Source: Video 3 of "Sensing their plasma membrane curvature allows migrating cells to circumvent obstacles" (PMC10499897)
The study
The authors use HL-60 cells, a human leukaemia line differentiated with DMSO into migrating neutrophil-like cells, to ask whether curvature-binding BAR domain proteins, mainly Snx33, play a part in how cells move.

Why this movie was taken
It is a comparison case for Snx33. The cell expresses eGFP-tagged IRSp53 (BAIAP2), a different BAR domain protein, known from earlier work to bind outward-curved membrane. No knockout is mentioned for this cell. Left panel: eGFP-IRSp53, which appears to be shown in inverted grey (darker means more signal). Right panel: bright-field of the same cell. In the general protocol, cells sit on fibronectin-coated glass and are stimulated with the chemoattractant fMLP (10 nM). The fluorescence method is not stated for this movie; TIRF is likely but unsure. The printed clock runs from 0 to 60 s over 7 frames, so about 10 s apart. The legend gives a 10 µm scale bar.

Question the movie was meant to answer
Where is IRSp53 in a moving cell, and does its distribution change as the cell moves?

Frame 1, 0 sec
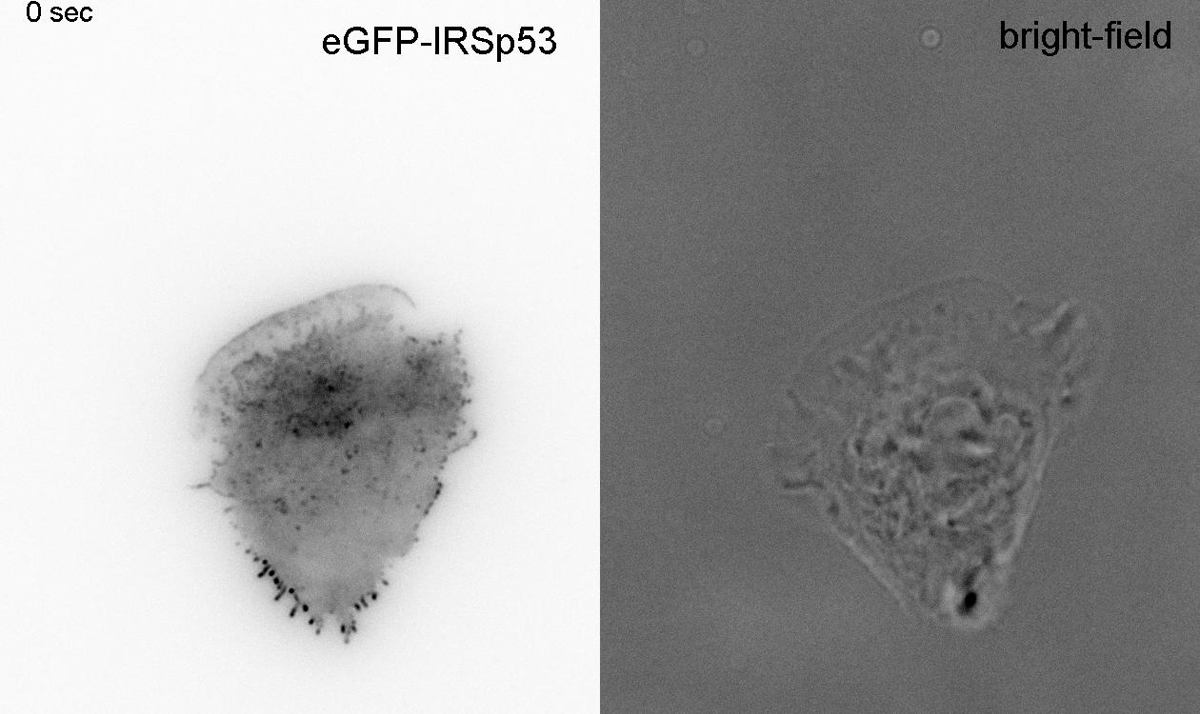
This cell, a neutrophil-like HL-60, is already polarised for crawling, with a broad thin lamellipod at one end and a narrow rear at the other. In cells like this, Rac and the WAVE complex drive branched actin that pushes the front membrane forward, while RhoA and myosin II contract the rear and pull it off the substrate. IRSp53 could link membrane shape to that machinery: from other work, its I-BAR domain binds PI(4,5)P2-rich membrane that bulges outward, and its other domains bind Cdc42, WAVE2 and actin regulators such as Eps8. The movie asks whether IRSp53 stays with particular membrane shapes as the cell moves.

At this moment IRSp53 is most concentrated in dots and short rods along the tapered rear margin, probably retraction fibres, whose tubular membrane suits an I-BAR domain. It also marks side spikes and, much more faintly, a thin line along the lamellipod rim. A mottled, punctate pool lies behind the lamellipod, perhaps ventral membrane folds or vesicles. Bright-field shows a front-side lobe reaching beyond the IRSp53 signal, possibly lifted off the glass if this is TIRF. One frame cannot show movement, so the direction of travel is inferred from shape.

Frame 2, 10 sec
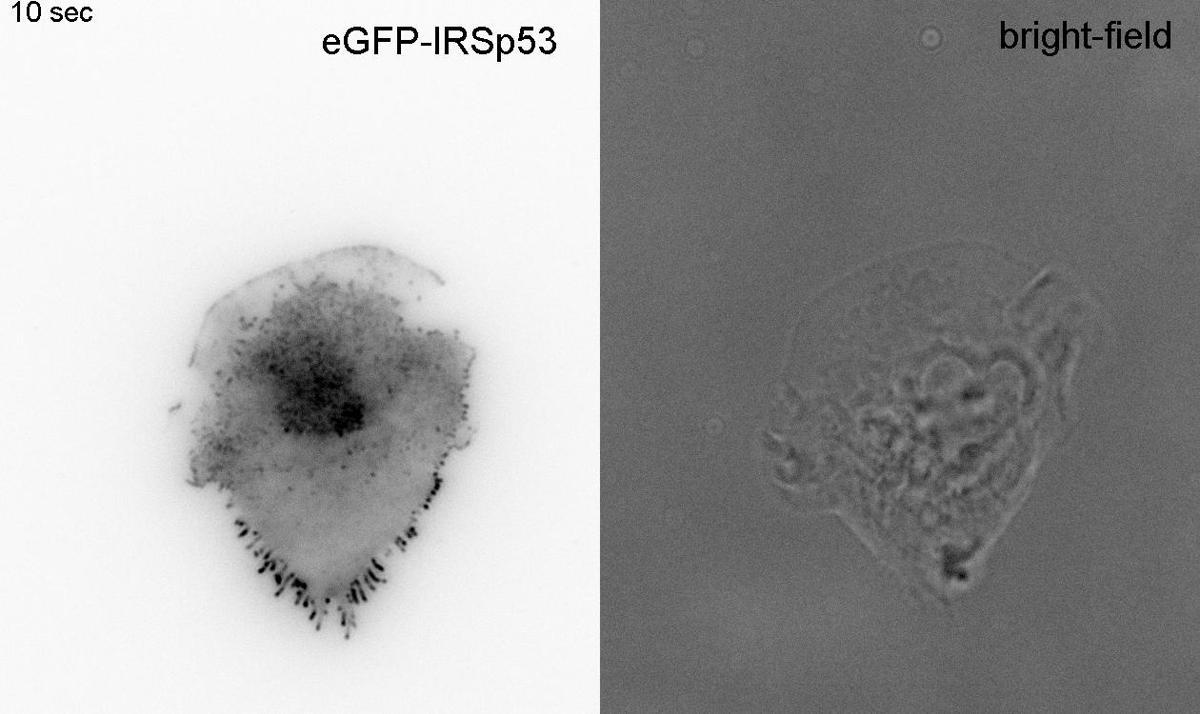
The cell is crawling, which confirms the direction inferred earlier: in 10 s the lamellipod rim moved forward by about a tenth of the cell's length, and the bright-field rear advanced by a similar amount. Actin polymerisation probably drives the front while myosin II pulls in the rear.

At the tapered rear, the outermost fibre tips barely moved as the cell margin withdrew, so the IRSp53-marked rods are now longer and more numerous on both flanks. This supports retraction fibres: adhesions probably hold the tips while the retreating body draws membrane into tubes, the shape an I-BAR domain prefers. IRSp53 may simply bind these tubes; the frames do not show that it makes them.

The new lamellipod carries only a faint IRSp53 rim, with little signal behind it. The punctate pool has become denser and sharper at its back edge, through clustering on folded ventral membrane or, if this is TIRF, closer contact with the glass.

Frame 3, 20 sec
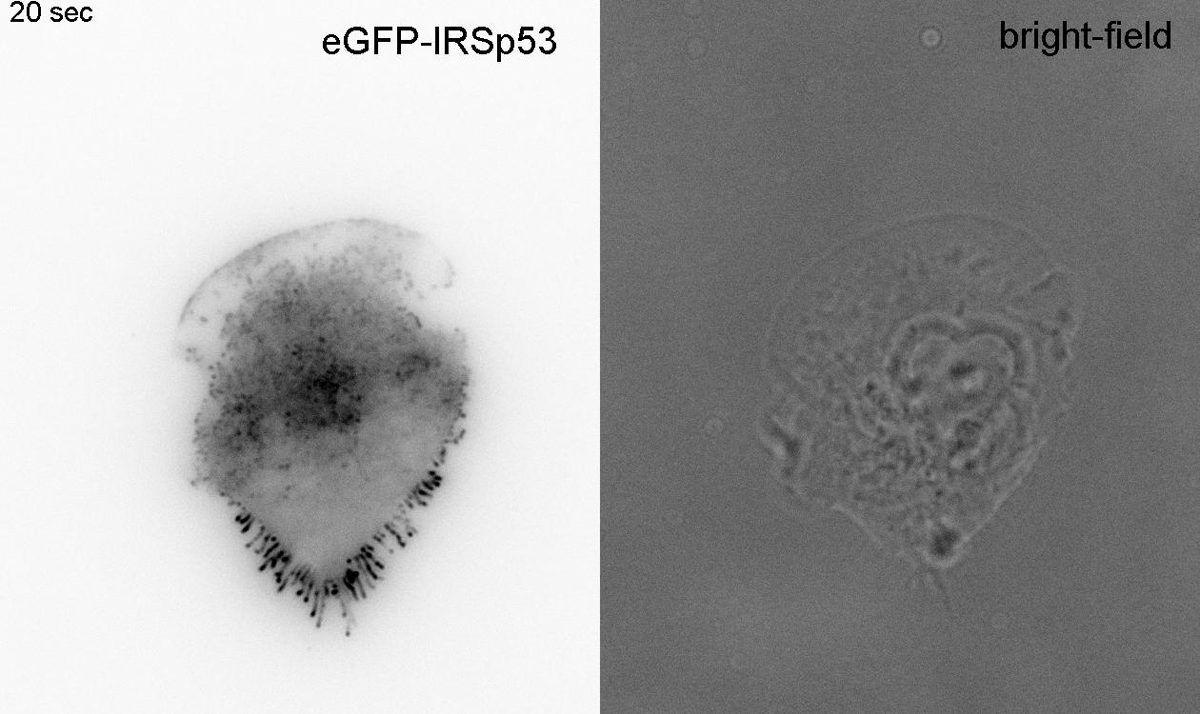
The cell keeps crawling by extending its front and withdrawing its rear, but the two are not perfectly matched: the lamellipod rim moved forward by about 8% of the cell's length and the rear margin by about 6%, so the cell stretched slightly as it advanced.

The longest rear fibres kept their tips in place while the body withdrew, and their IRSp53-marked shafts lengthened. Farther forward on the flank, dots have become short rods, so fibres are probably being drawn out wherever the margin retreats from adhesions. Bright-field now shows thin strands trailing behind the rear, which strengthens the retraction-fibre reading. IRSp53 is often beaded along them, perhaps because tube width or protein clustering varies; in reconstituted tubes, IRSp53's I-BAR domain can separate into protein-rich and protein-poor stretches (PMC4634128).

At the front, IRSp53 remains only a faint rim. The dense central pool has loosened, with puncta now farther forward and toward both flanks, so its earlier sharpening was transient. Changing ventral folds or contact with the glass could explain this; neither is resolved here.

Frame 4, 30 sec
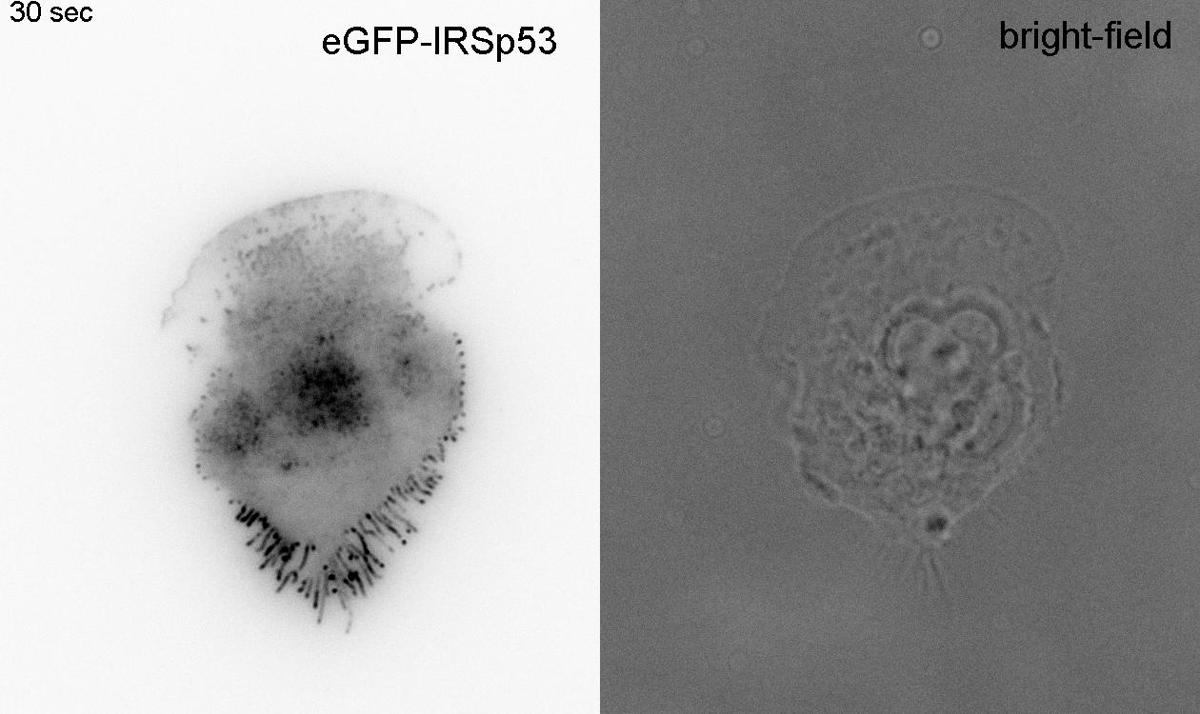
The cell keeps crawling, its front rim again advancing by about 8% of its length and its rear margin by about 6%. Because the tips of the longest rear fibres stayed in place while the body withdrew, their IRSp53-marked shafts lengthened, and bright-field now shows several thin strands fanning out behind the rear. Probably adhesions still hold the tips while myosin-driven retraction draws out more tube.

On one flank, ahead of the fibres, IRSp53 now marks a row of discrete, spaced dots at the margin, where only a few faint ones were visible before. These could be the starting points of new fibres, each at a small adhesion, as dots farther back became rods earlier.

On that same side of the front, the lobe that lay beyond the IRSp53 signal at the start has lost its bright-field ruffles and is now outlined by a thin IRSp53 rim, so it has probably flattened into the lamellipod. Elsewhere the rim remains faint, and fine puncta have filled in behind it as it advanced. The central pool has condensed again, alongside a separate flank patch, so it fluctuates rather than having sharpened only once. The central patch barely shifted relative to the glass while the nucleus moved forward, perhaps reflecting ventral membrane held there.

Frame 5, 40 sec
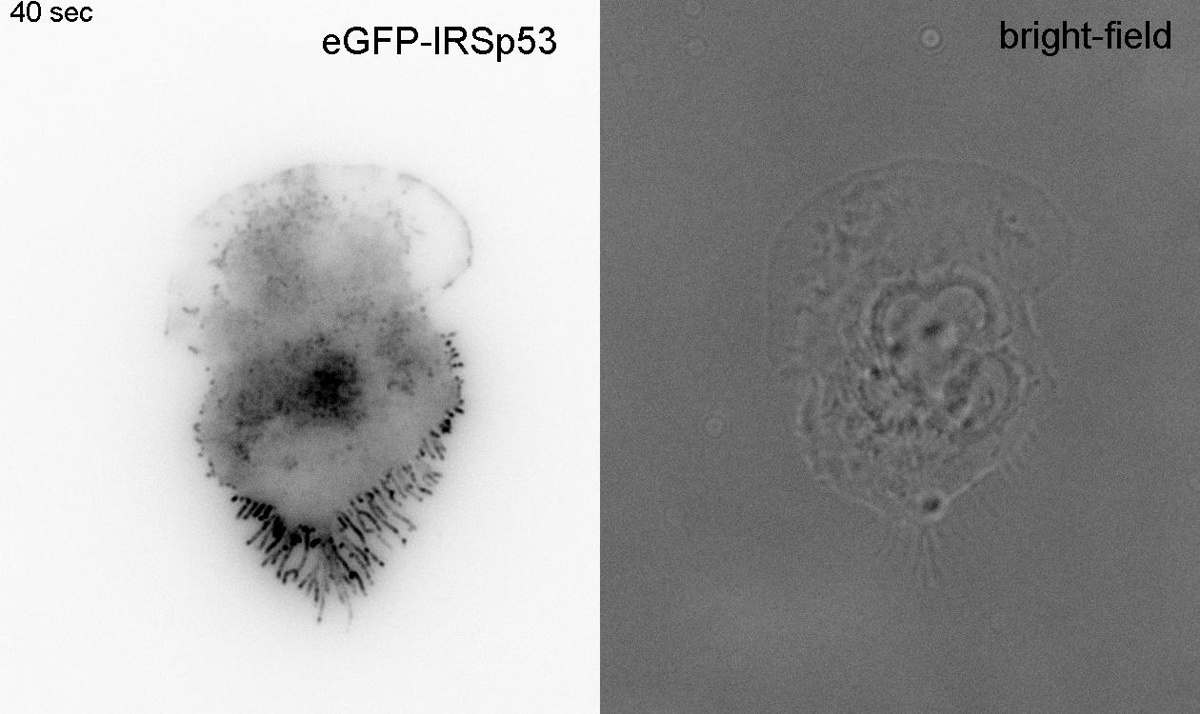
The cell keeps crawling, and its flank now shows how new fibres arise. The row of IRSp53 dots noted ahead of the rear fibres has turned into short rods: their outer ends stayed near the old dot positions while the margin drew inward. This supports the earlier guess that each dot was a point where membrane stayed attached. Adhesions probably hold these points while myosin-driven retraction pulls the membrane between them and the body into tubes, which the I-BAR domain can bind. So IRSp53 sites seem to form along the flanks and become rear fibres as the body passes.

At the rear, the longest tips again barely moved as the margin withdrew, lengthening the shafts. The front advanced by a similar distance, yet IRSp53 there remains a faint, broken rim, clearest around one side lobe. Actin-driven protrusion therefore proceeds without strong IRSp53 build-up at the rim.

The central core stayed nearly fixed to the glass, while the neighbouring flank patch spread into a band joining it, another rearrangement of the unresolved ventral pool.

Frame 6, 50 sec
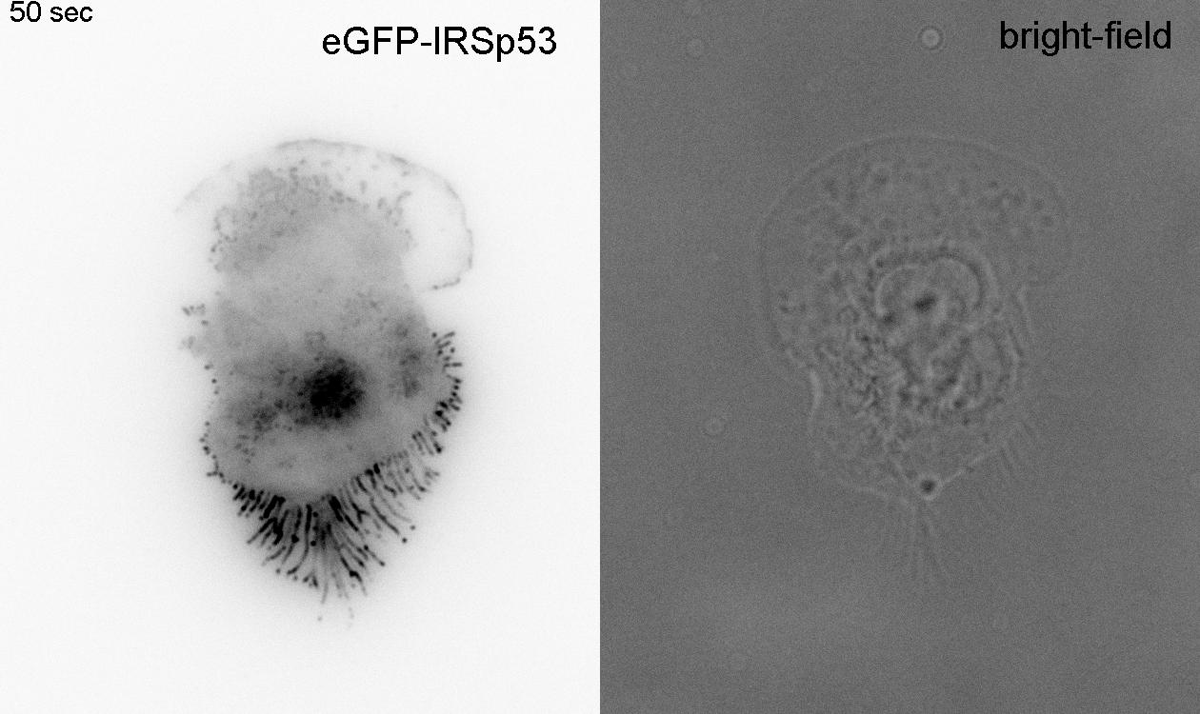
The cell keeps crawling with front and rear coupled: the lamellipod rim and rear margin each advanced by well under a tenth of its length. Many rear fibres kept their outer ends in place and gained length at the body end, where clumps of IRSp53 became longer, straighter shafts. Tube membrane is therefore probably drawn from the cell body as it retreats. The farthest ends are now faint or broken into isolated beads, perhaps because older tube thins, lifts off the glass or gets little fresh IRSp53.

The flank rods also lengthened inward. On the opposite flank, the faint rim has gone, and IRSp53 dashes that already lay just inside it have grown into small clusters of short rods. Bright-field still shows the lobe reaching past them, so they lie beneath it rather than at its edge: they could be attached points or folds in the lobe's underside.

At the front, IRSp53 remains a faint rim, with discrete puncta behind it. The central core is compact again and nearly fixed to the glass, while the band joining it to the flank patch has thinned, so that link was transient.

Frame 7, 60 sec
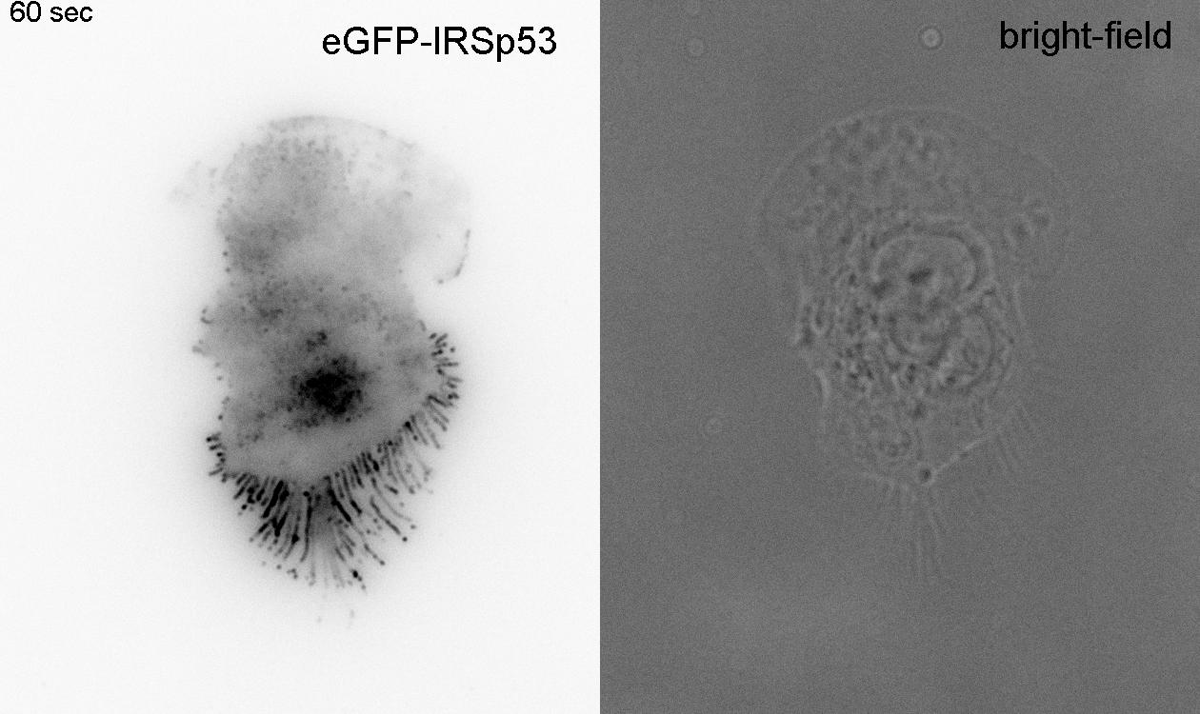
The cell keeps crawling, and the opposite rear flank now repeats the dot-to-rod sequence. IRSp53 dots there became short rods whose outer ends stayed put as the margin withdrew, so membrane held at adhesions is probably being drawn into tubes on both sides. Many rear tips again kept their positions, but several central and older shafts have faded or broken into beads while the ventral sheet kept its signal. IRSp53 is therefore not retained evenly as fibres age, and bleaching is an unlikely cause.

Farther forward, the small clusters beneath the lobe shifted inward and lost rods instead of lengthening, so folded membrane now fits better than firmly attached points.

The front rim advanced by about a fifteenth of the cell's length with only faint IRSp53, while the rear tip moved by roughly half as much, so the rear lagged and the cell lengthened a little. On the side lobe most of the rim signal has gone, although bright-field still shows the lobe; it may have lifted off the glass, if this is TIRF. The central core stayed nearly fixed while the flank patch faded.

Across the minute, IRSp53 remained strongest on rear and flank fibres, re-forming there as the cell moved.

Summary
This neutrophil-like cell crawls by coupling a protruding lamellipod to a retracting rear, probably through branched actin at the front and myosin II behind. Over 60 s the front advanced about half a cell length and the rear about 0.4, so the cell lengthened by roughly a tenth. Both ends were fastest in the first 10 s, and the rear slowed most at the end.

At 0 s, IRSp53 marked dots and short rods along the tapered rear. As the margin withdrew (10–30 s), many outer ends stayed nearly fixed to the glass and the rods lengthened into fibres, with matching strands in bright-field. Adhesions probably hold the ends while retraction draws out membrane tubes, whose shape suits an I-BAR domain. Spaced flank dots at 30 s became short rods at 40 s and longer ones by 50 s, and the opposite rear flank followed by 60 s. Meanwhile some older fibres faded or beaded, and the pointed rear became broader.

The lamellipod rim carried faint, often broken IRSp53, yet as a distinct line that was mostly somewhat stronger than the thin lamellipod just behind it. A ruffled side lobe gained this rim as it smoothed by 30 s and lost most of it by 60 s. A ventral pool fluctuated, then condensed into a compact core that barely moved relative to the glass.

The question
IRSp53 is strongest on rear and flank fibres, with a weaker line at the lamellipod rim and a separate dense ventral core. Its overall rear bias persists, but its local distribution changes: sites appear along the flanks, lengthen as the margin withdraws, and some older ones fade. The 0, 20 and 30 s frames show rear fibres lengthening; 30, 50 and 60 s show flank dots becoming rods.

The movie answers where IRSp53 is, and that it redistributes, clearly for this one cell. It answers why only partly. Typical fibre spots carried about 1.2–1.8 times the IRSp53 signal of the nearby ventral sheet. In another cell of the same study, a membrane marker (mCherry-CAAX) made its fibres only about half as bright as the sheet. That suggests real enrichment on the fibres, not just extra membrane, but the comparison is between two cells. Both fibres and the front rim bulge outward, so curvature binding fits; curvature was not measured, and no membrane marker was imaged in this cell to rule out glass contact, especially at the faint rim.

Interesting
1. The central IRSp53 core stays within a few per cent of a cell length of one spot on the glass for the whole minute, while the nucleus moves forward by nearly half a cell length. It also grows more compact, clearly so after 20 s. It could be adhesion-linked membrane or a ventral invagination. The observation is firm, its identity unknown. Test: co-image integrin, clathrin and a membrane dye in TIRF, then use correlative electron microscopy.

2. Flank dots are spaced along the margin before rods grow there (30–50 s). Adhesions may set where tubes form, or IRSp53 clusters may help to place them. I am fairly sure of the sequence, unsure of the cause. Test: faster imaging with paxillin or integrin, fibronectin micropatterns, and IRSp53 knockout or an I-BAR mutant.

3. Some older fibres fade or bead, especially centrally (30–60 s), while the ventral sheet keeps its signal and bright-field still shows strands behind the rear, so bleaching is unlikely to explain it. IRSp53 may leave ageing tubes, or tubes may thin, break or lift. I-BAR can also separate into rich and poor stretches on a tube, as in reconstituted membranes (PMC4634128). Confidence is good for fading, low for mechanism. Test: ratio to a membrane marker, FRAP along fibres, and matched TIRF and confocal imaging.

